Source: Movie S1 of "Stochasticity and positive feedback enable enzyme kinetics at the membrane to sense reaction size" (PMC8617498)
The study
The authors rebuild membrane reactions outside cells, with purified soluble enzymes acting on lipids or Ras in artificial membranes (liposomes, coated microbeads, flat supported bilayers), and measure reaction kinetics in membranes of different dimensions.

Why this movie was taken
It is part of the first tests of PTEN, a phosphatase that converts the lipid PI(3,4,5)P3 to PI(4,5)P2. No cells are present. Microbeads of 6.89 µm and 2.34 µm diameter are coated with a lipid bilayer (mainly DOPC, with 2% PI(3,4,5)P3) and tethered to glass; 200 nM PTEN acts on them from solution. Red is TR-DHPE (Texas Red lipid), a membrane label at fixed density (0.5%). Green is Alexa488-PLCδPH, a soluble sensor that binds PI(4,5)P2, the reaction product. Confocal imaging, single merged panel with one large and one small bead. The printed clock runs from 00:00 to 09:40 (apparently min:s; about 20 s per frame if evenly spaced, 30 frames). Scale bar 2 µm.

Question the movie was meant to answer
How does the PI(4,5)P2 sensor signal on each bead's membrane change over time, and how do the two beads compare?

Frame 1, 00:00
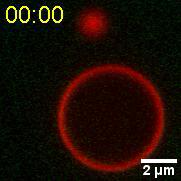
Two lipid bilayers, each wrapped around a bead, offer PTEN the same substrate at the same nominal density but in different total amounts: the larger sphere has nearly nine times the membrane area. PTEN must come from solution, dock on the membrane and remove the 3-phosphate from PI(3,4,5)P3, leaving PI(4,5)P2. Other work shows that PTEN's N-terminal motif binds PI(4,5)P2 and that this prolongs its stay on the membrane (PMC7048775), so product can help retain more enzyme. The PLCδ PH domain reports product by moving from solution onto the membrane. Because both beads share one enzyme pool, the experiment asks whether membrane size alone alters the reaction's course. If rate depended only on local lipid density, the two should convert in parallel.

At this moment, neither membrane has accumulated much PI(4,5)P2. The Texas Red lipid marks a continuous bilayer around the large bead and the membrane of the small one, while the sensor is a very faint background with at most a broken trace along the large bilayer and none on the small. Dissolved sensor is itself so weak here that absence of signal is poor evidence for absence of product. PTEN is unlabelled, so it could already be bound. The small bead appears as a blurred disc, probably sectioned near its cap, so sensor should be judged relative to Texas Red on each bead, not by raw brightness.

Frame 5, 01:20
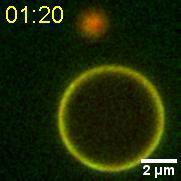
PTEN is now converting PI(3,4,5)P3 on both beads, and the larger membrane is pulling ahead. Dissolved sensor more than doubles between 00:00 and 00:20 and then stays level, probably as reagents arrive, so the reaction effectively starts here. The large bilayer recruits the PI(4,5)P2 sensor from about 00:20 and by 01:20 sensor matches or slightly exceeds Texas Red. Early sensor is a little uneven around the circumference, but that evens out by about 01:00, which fits product forming all over the sphere and mixing by lipid diffusion. The small bead gains sensor from about 00:40 and by 01:20 carries roughly half as much relative to Texas Red. Its blurred section makes the size of this gap uncertain.

Slow delivery from solution is an unlikely cause, since diffusion supplies a smaller sphere faster per unit area. More probably, the larger membrane binds or activates more PTEN per unit area, perhaps through product feedback, though neither enzyme nor feedback is visible here.

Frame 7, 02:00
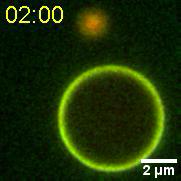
PTEN is still producing PI(4,5)P2 faster on the large bead. Its membrane recruits more sensor at both 01:40 and 02:00, so sensor now clearly outweighs Texas Red around the whole circumference and no stretch of membrane lags for long. Other work finds PI(4,5)P2 diffusing at about 5 µm² per second in a fluid artificial bilayer (PMC7048775), fast enough to spread across a sphere this size within tens of seconds, so the surface probably acts as one shared product pool. The large bead's gain is already slower than during its first minute, as expected once substrate starts to run down, but it has not levelled. Dissolved sensor stays steady, so reagent arrival does not explain the gain.

The small bead's membrane also keeps gaining sensor, at roughly half the rate relative to Texas Red, and is still weighted toward Texas Red. Texas Red does not fade on either bead, so bleaching does not create this gap. Curvature sensing is also improbable, because both spheres are nearly flat at the scale of a protein. Stronger PTEN accumulation or feedback on the larger membrane remains my guess; the rise alone does not prove feedback.

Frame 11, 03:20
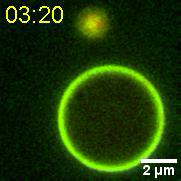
PTEN is steadily building PI(4,5)P2 on the small bead, while the large bead's gain is slowing. The small membrane's sensor, allowing for flicker, has climbed at a nearly constant rate since about 00:40. It passes half of Texas Red's level before 02:00, draws level between 02:20 and 02:40, and by 03:20 slightly exceeds it. The large bead drew level near 01:10, so the small one trails by about 80 seconds. It is slow, not inert: its substrate is accessible, and the shared solution still supplies enzyme and sensor.

The small bead shows no clear slow phase followed by a faster one, beyond the first half minute when reagents were arriving. Its steady climb does differ from simple first-order conversion, which would slow from the outset. Product feedback that offsets falling substrate, or enzyme working near saturation, could both hold the rate up. The shifting patches on the small bead are probably noise.

The large bead's sensor still rises evenly but by less in each frame. The brightest part of its membrane is reaching the display limit, yet the dimmer margins, well below that limit, slow in the same way, so the approach to a plateau is real.

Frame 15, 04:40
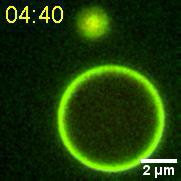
PTEN keeps converting substrate on the small bead, while product signal on the large bead has levelled off. The small membrane is little changed at 03:40, then recruits more sensor from 04:00, and by 04:20 to 04:40 sensor outweighs Texas Red across most of it. These steps are flicker on a continuing climb at close to the earlier rate. The large bead went from parity to clear excess in about 50 s; the small one took about 90 s. Its reaction is therefore slower as well as later, as expected if less PTEN works per unit area, though blur limits that comparison.

The large bead's sensor stays high and even, with only flicker-sized changes since about 04:00. Its dimmer margins, below the display limit, are flat too, so most of its PI(3,4,5)P3 is probably converted, although sensor binding could also have reached its maximum. Dissolved sensor is steady and the large bead shows no matching loss, so the small bead's gain most likely reflects new PI(4,5)P2 rather than sensor moving between beads. The gap is narrowing, consistent with both membranes heading toward a similar product density at different speeds.

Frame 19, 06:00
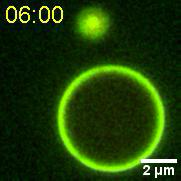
PTEN is finishing the remaining conversion on the small bead, while the large bead's membrane holds its product. The small membrane gains sensor by 05:00 and more by 05:40, when sensor outweighs Texas Red nearly everywhere; 06:00 is slightly lower, a dip about the size of this bead's flicker. Its near-constant climb therefore gives way rather abruptly to a plateau at about 05:20 to 05:40. The outer part of its disc, below the display limit, levels in the same way. A rate held up until little substrate remains could reflect product feedback or saturated enzyme, and sensor binding that has reached its maximum could also sharpen the bend.

The large bead's sensor has stayed flat and even for over a minute. With no kinase described in this system, nothing should rebuild PI(3,4,5)P3, so a lasting plateau is expected.

The small bead's approach to a similar sensor-to-Texas Red balance argues against its lag reflecting a large shortage of substrate. The beads seem to differ mainly in how fast PTEN acts: the small one takes about twice as long to reach each stage.

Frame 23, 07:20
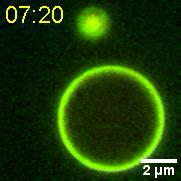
PTEN's net work on the small bead appears to be over, and product on the large bead is nearly steady. After the dip at 06:00 the small membrane's sensor recovers by 06:20 to 06:40, but only to the level already reached at 05:40, so this is flicker rather than further gain. Both beads now look close to a plateau.

If PTEN had simply lost activity with time, the slower bead should have stalled with clearly less product. Its sensor-to-Texas Red balance instead matches the large bead's closely, so substrate depletion is the likelier reason for the halt, though blur and possible sensor saturation limit that comparison.

PH domains exchange between membrane and solution; in other work a related one, from Grp1, left a bilayer at about 0.16 per second, a stay of several seconds (PMC5813967). The steady signal therefore probably reflects a stable PI(4,5)P2 density with sensor continually binding and leaving. The large bead's sensor slips by only a few percent while Texas Red holds, and the small bead shows no loss, so there is no sign of substantial product loss or strong sensor bleaching.

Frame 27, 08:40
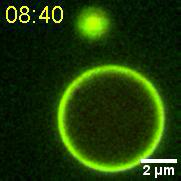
Both membranes now hold a nearly steady PI(4,5)P2 signal, with no new production visible from 07:20 to 08:40. The large bead has kept its even sensor coat for about four minutes, and the small bead has stayed near its own plateau for about three. That persistence makes a mere pause in PTEN's work on the small bead less likely and favours near-exhaustion of PI(3,4,5)P3 on both, although maximal sensor binding could still hide slow conversion.

The large bead does lose sensor slowly: it is about 5% below its level at 05:00, while its Texas Red and the dissolved sensor are unchanged. Gradual bleaching of bound sensor or a slight loss of sensor binding could do this. It is too small to suggest that product is being reversed, and the small bead shows no clear match for it. On the small bead the sensor dips briefly at 07:40, so Texas Red stands out, then recovers; unconverted substrate would not come and go like that.

Membrane size thus seems to have changed the speed of conversion more than its approximate endpoint. The plateau itself cannot tell product feedback from delayed PTEN binding; any evidence for that lies in the earlier rise.

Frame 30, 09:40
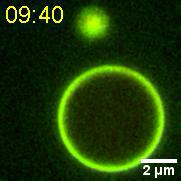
Neither membrane shows net PI(4,5)P2 production or loss between 08:40 and 09:40. The large bead keeps its even sensor coat, now for about five minutes, and the small bead stays near its own plateau. Sensor on the small bead dips at 09:20, letting Texas Red stand out, and recovers by 09:40, so this is again flicker.

The movie ends with both membranes probably near exhaustion of PI(3,4,5)P3, at similar sensor-to-Texas Red balances. The small bead reached half its plateau about 80 seconds after the large one and nine tenths of it more than two minutes after, taking about twice as long at each stage. This looks like a slower reaction throughout rather than a fixed delay. It supports size-dependent PTEN kinetics, probably because the larger membrane retains or activates more enzyme per unit area, perhaps through product feedback. One pair of beads cannot exclude bead-to-bead variation, however. Many beads, labelled PTEN and a feedback-deficient mutant would test the idea.

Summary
PTEN works from solution: it docks on the bilayer, removes the 3-phosphate from PI(3,4,5)P3 and leaves PI(4,5)P2, which recruits the PLCδ PH sensor. At 00:00 sensor is nearly absent from both membranes, and dissolved sensor arrives by 00:20. The large bead recruits sensor from about 00:20, balances Texas Red near 01:10, then slows and is level by about 04:00. The small bead gains sensor from about 00:40 at a nearly constant rate, balances Texas Red between 02:20 and 02:40, shows clear excess by 04:00–04:20 and levels at about 05:20–05:40. Both signals then hold to 09:40 apart from flicker and a slow loss of about 5% on the large bead. Membrane regions below the display limit level off too, so the plateaus are real; little substrate probably remains, though maximal sensor binding could contribute.

In other work, PI(4,5)P2 binds PTEN's N-terminal motif and prolongs its stay on the membrane (PMC7048775), and PTEN's reaction can be autocatalytic (PMC5813967). Feedback alone would not make a well-mixed membrane size-sensitive, however; some step, perhaps enzyme retention, must depend on size. PTEN itself is unlabelled here.

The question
The sensor signal rises on both beads, but sooner and faster on the large one. Half of the plateau is reached at about 01:10 on the large bead and 02:30 on the small; nine tenths at about 02:30 and 04:50. The small bead thus takes about twice as long at each stage, and the gap widens from about 80 seconds to more than two minutes. Both end at broadly similar sensor-to-Texas Red balances.

The movie clearly answers the direction, order and approximate ratio of speeds for this pair. The molecular amounts remain uncertain, because the small bead is blurred and equal brightness of the two labels depends on display scaling. One pair cannot establish that size is the cause.

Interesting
1. The small bead's gain is nearly steady until it stops, without a clear slow start once reagents have arrived. Simple first-order conversion should slow throughout; product feedback that offsets depletion, saturated enzyme or maximal sensor binding could each explain the shape. Confidence is moderate for the shape and low for the cause. Companion movies on flat bilayers give a hint: wild-type PTEN converts open membrane sooner than small enclosed squares (half-signal near 01:40 against 02:30), whereas PTENΔPBD shows no such lead. This suggests that the deleted region matters, but there is one movie of each, at very different enzyme concentrations. Preloading PI(4,5)P2 and imaging labelled PTEN on beads would test it.

2. The large bead gains product around its whole circumference, with slight early unevenness that fades by about 01:00 and no travelling front. Lipid diffusion probably mixes product faster than local feedback can build a domain. Confidence is moderate, since 20 s sampling could miss brief domains. Faster imaging, photobleaching of labelled lipid and larger or less fluid membranes would test this.

3. The small bead's slowness opposes simple diffusive supply, which favours small spheres per unit area. One guess is that PTEN leaving a larger sphere rebinds more often before escaping, prolonging its action. Other work finds that PTEN stays on a bilayer for only tens of milliseconds on average (PMC7048775) and hops, rebinding nearby, on cell membranes (PMC4161299). Confidence is low. Single-molecule dwell times, many bead sizes and altered solution viscosity would test it.

